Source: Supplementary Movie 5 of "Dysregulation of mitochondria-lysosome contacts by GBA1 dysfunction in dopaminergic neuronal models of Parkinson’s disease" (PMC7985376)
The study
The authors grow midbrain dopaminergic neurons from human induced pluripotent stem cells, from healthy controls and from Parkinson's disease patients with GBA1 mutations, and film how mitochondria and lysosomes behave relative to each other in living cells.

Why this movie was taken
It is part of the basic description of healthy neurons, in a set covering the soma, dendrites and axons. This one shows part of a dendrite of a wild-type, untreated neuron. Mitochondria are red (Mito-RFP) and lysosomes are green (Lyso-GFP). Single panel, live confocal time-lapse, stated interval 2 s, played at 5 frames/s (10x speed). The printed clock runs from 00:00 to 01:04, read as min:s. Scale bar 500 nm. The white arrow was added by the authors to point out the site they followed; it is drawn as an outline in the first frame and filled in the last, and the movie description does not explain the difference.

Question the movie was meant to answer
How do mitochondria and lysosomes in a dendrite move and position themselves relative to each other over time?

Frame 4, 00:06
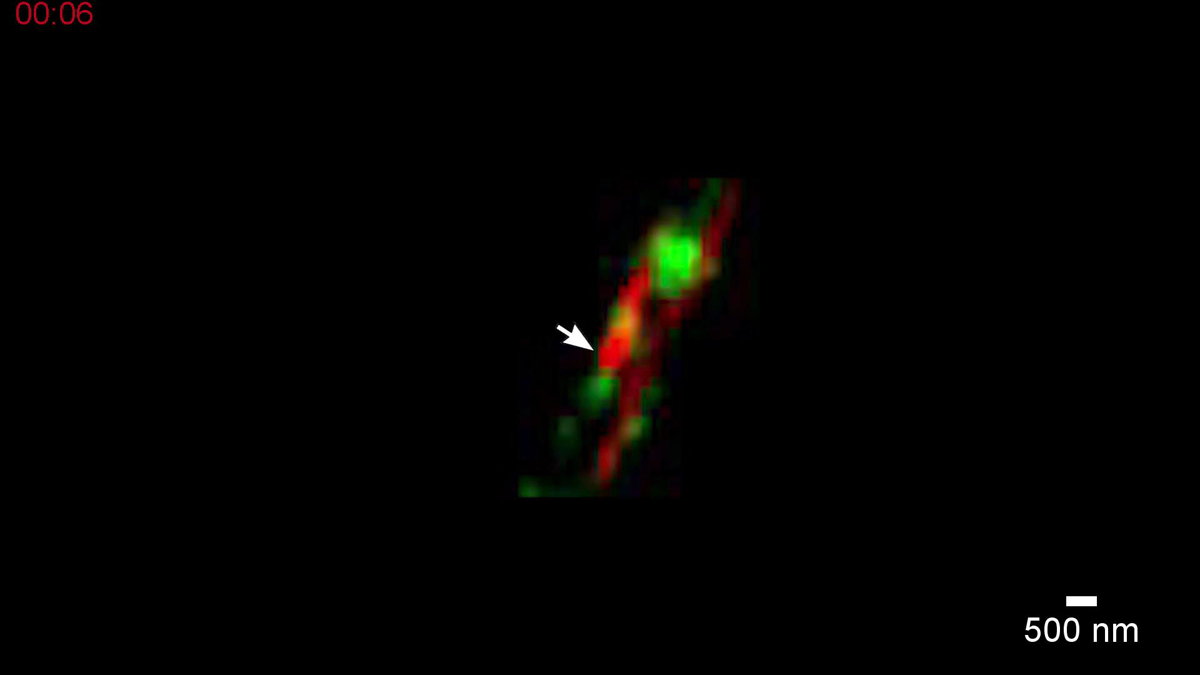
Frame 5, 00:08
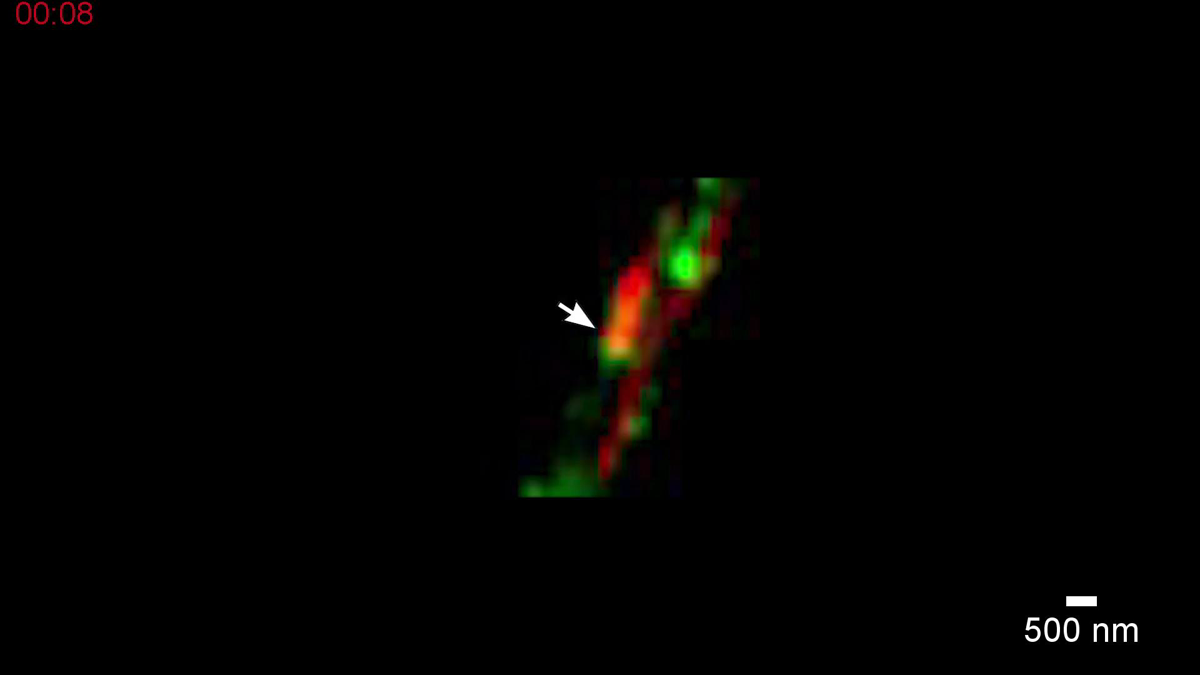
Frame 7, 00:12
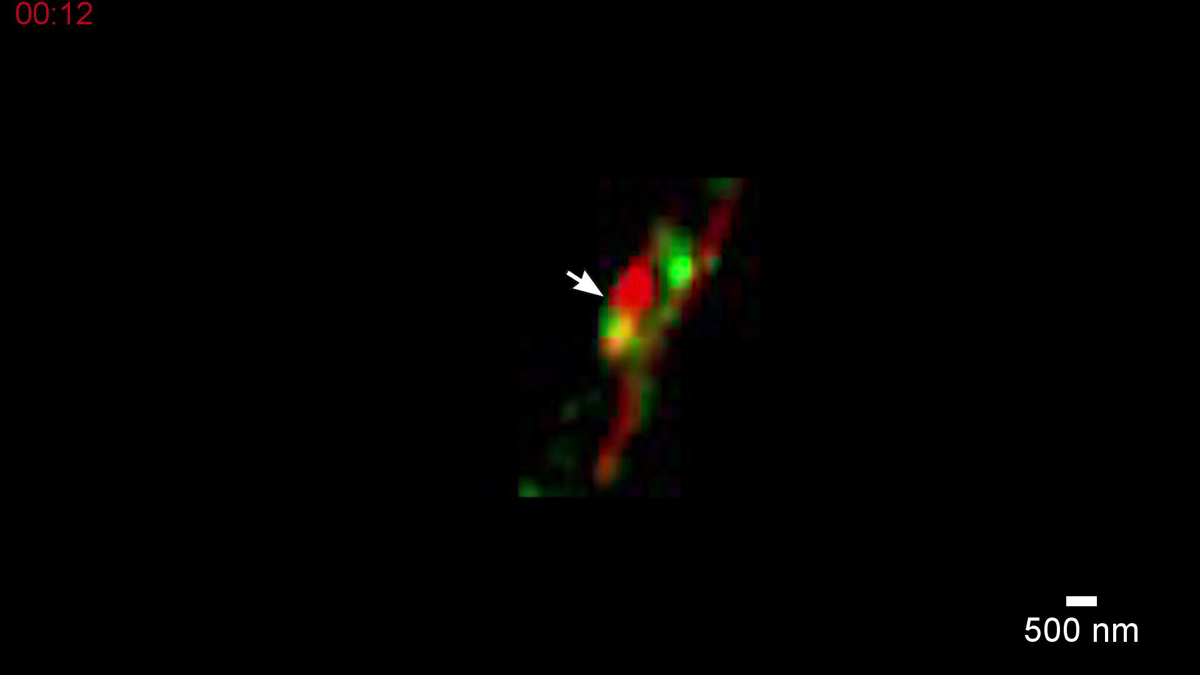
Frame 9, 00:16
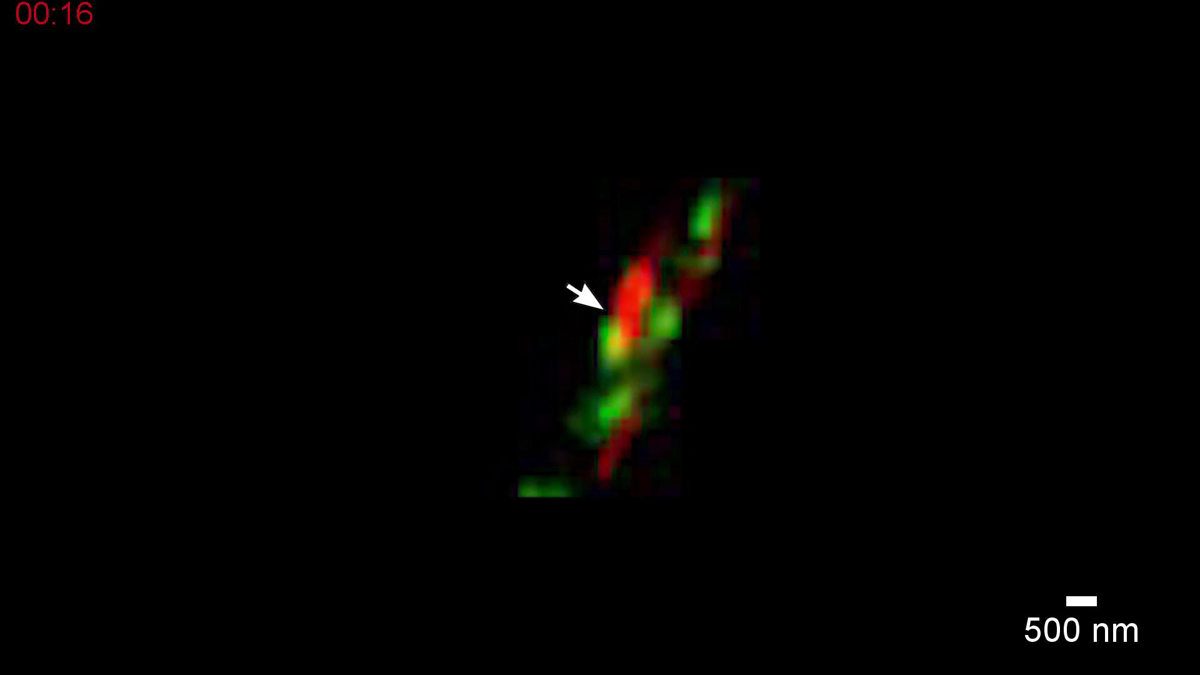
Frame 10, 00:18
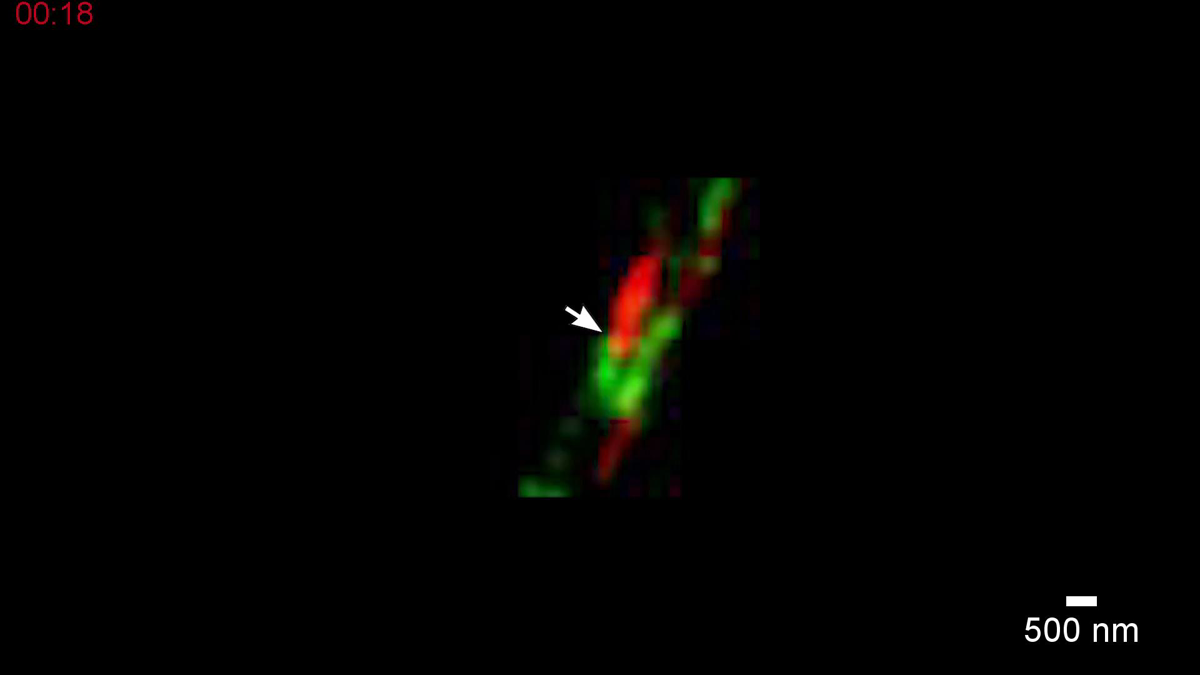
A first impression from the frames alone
The mitochondrion appears to shorten and thicken each time the lysosome advances into its tip: pushing instead of towing?. Seen: at 00:06-00:08 the lysosome closes on the tip faster than the tip draws back. By 00:12-00:14 the mitochondrion is a short, thick, rounded body, and it lengthens again at 00:16-00:18 once lysosomal signal slides off the tip. At 01:00-01:04 the lysosome moves about twice as far as the tip in the same direction, and the body ends shorter and blunter. Inference: the notes weigh towing by a tether against independent following. A motor-driven lysosome pressing on a compliant tip would also make the lysosome move farther and the mitochondrion compress while its far end stays put. Tilt in depth and optical blur are serious alternatives. Only two episodes are seen, and vesicle identity is uncertain after 00:12.

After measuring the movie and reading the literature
Apparent mitochondrial squashing is mostly colour overlap
In one neuron's dendrite a mitochondrion looks squashed when a lysosome moves onto its end, but much of this is green covering red; what remains is a small shortening, clear in only 1 of 5 lysosome steps, which does not show that the lysosome pushes.

The first reader saw a dendritic mitochondrion grow short and round when a lysosome moved onto its tip, and asked whether the lysosome pushes. What would settle this, the order of lysosome and tip motion, three-dimensional length, and a block of motors or tethers, could not be tested: steps are simultaneous at this frame rate and the rest is not in the data.

The most striking frames, 00:12-00:14, are a colour effect. Pure-red length drops to 62-68 px from about 99 at rest, but the whole red organelle measures 105 px (about 1.75 um) against 108 (red-only views). Bleed-through of green into red was not excluded.

A smaller change is real in the pixels. From 00:06 to 00:08 the near tip moves in 16 px while the far end stays, a 14% shortening of about 250 nm, or 1.5 source pixels. The far end then moves up and length recovers while green is deepest on the body. At 01:00-01:04 the lysosome moves 26 px and the tip 13, as the reader said, but the far end moves 11 too, and length changes by 2% at half maximum or 5-11% at fixed thresholds.

Counting all five lysosome advances of 5 px or more, the mitochondrion shortens in two, and beyond its parked-lysosome scatter in one. Overlap does not predict length over frames 4-33 (rho 0.01-0.08), although the measurement does detect an artificial 10-30% squeeze. Evidence on the other side: the four shortest frames all lie in the two episodes, mean length in the first is 6% below rest with greater width, and half-maximum length rises in both lysosome retreats. The parked minimum is only 1-4 px longer, below one source pixel.

The axon movie, the one other testable contact, gives no significant relation. Fig. 2a shows this dendrite as a contact from 2 to 70 s; I found nothing there or in the text read on compression. Its panel times may not match the movie clock, judged by eye, so frames may be missing.

Mitochondria that shorten by about 13% as their two ends move at different speeds are known (PMC6013701), and so is pushing by larger bodies (PMC5679753). I conclude that the 'repeated compression' is mainly overlay on a sliding mitochondrion, plus one shortening of ordinary size whose cause is untested. The claim covers this one mitochondrion only.

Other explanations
1) Lysosome pushes a compliant tip (about 7%). For: step 4-5 (lysosome +36, tip +16, far end 0 px); shortest frames fall in the episodes; length rises in 2 of 2 retreats by half maximum. Against: shortening in only 2 of 5 advances; length recovers at frames 7-8 with green deepest; no correlation of overlap with length; signals overlap rather than abut.
2) Tilt, focus or blur makes the residual change (about 20%). For: single-plane confocal; width and summed red vary together (rho = 0.63); change is at most 1.5 source px. Against: does not by itself explain lysosome and tip stepping together.
3) Something else, including missing frames and vesicle mix-up (about 8%). Frames 9-10 show two or three green bodies near the tip, so the advance and the retreat may involve different vesicles. By eye, Fig. 2a panels t = 2 and 26 s match movie frames 4 and 12, only 16 s apart on the movie clock, so the 4-5 jump may not be 2 s.

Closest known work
Nearest, opened: PMC6013701. Rod-like mitochondria in Xenopus melanophores shorten during retrograde runs (characteristic 13%), the rear tip about 30% faster than the leading tip; one example re-extends on reversal. Same: size of change and unequal end motion. Differs: not neurons, no lysosome. Left as new: only that a similar change coincides with a lysosome at the tip, n = 1 mitochondrion.
PMC5679753 (opened): moving bacteria or an AFM tip push or thin mitochondria, often followed by fission. Differs: larger bodies or external force, not lysosomes.
PMC10008531 (opened): mitochondrial shape fluctuates in seconds to minutes through cytoskeletal forces. Differs: no lysosome.
Abstract only: PMC6333918 (late endosomes pause on axonal mitochondria); PMC10998583 (tensile force drives tail fission).
Seven searches returned no paper claiming end-on compression by lysosomes.

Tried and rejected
Blob lengths at fixed thresholds: depend on brightness and join a dim tail, kept as a threshold check. Lag analysis: no order. Drift: rejected, though neighbour matching is unreliable in frames 11, 12, 32 and for the lower tail in 29-33. Bleed-through: failed because white arrow pixels were picked up in most frames, so it remains untested; green leaking into red could hide shortening at frames 7-8. My first draft said lengths of 96-98 px occur with the lysosome parked; the parked minimum is 98.2, so that is corrected.

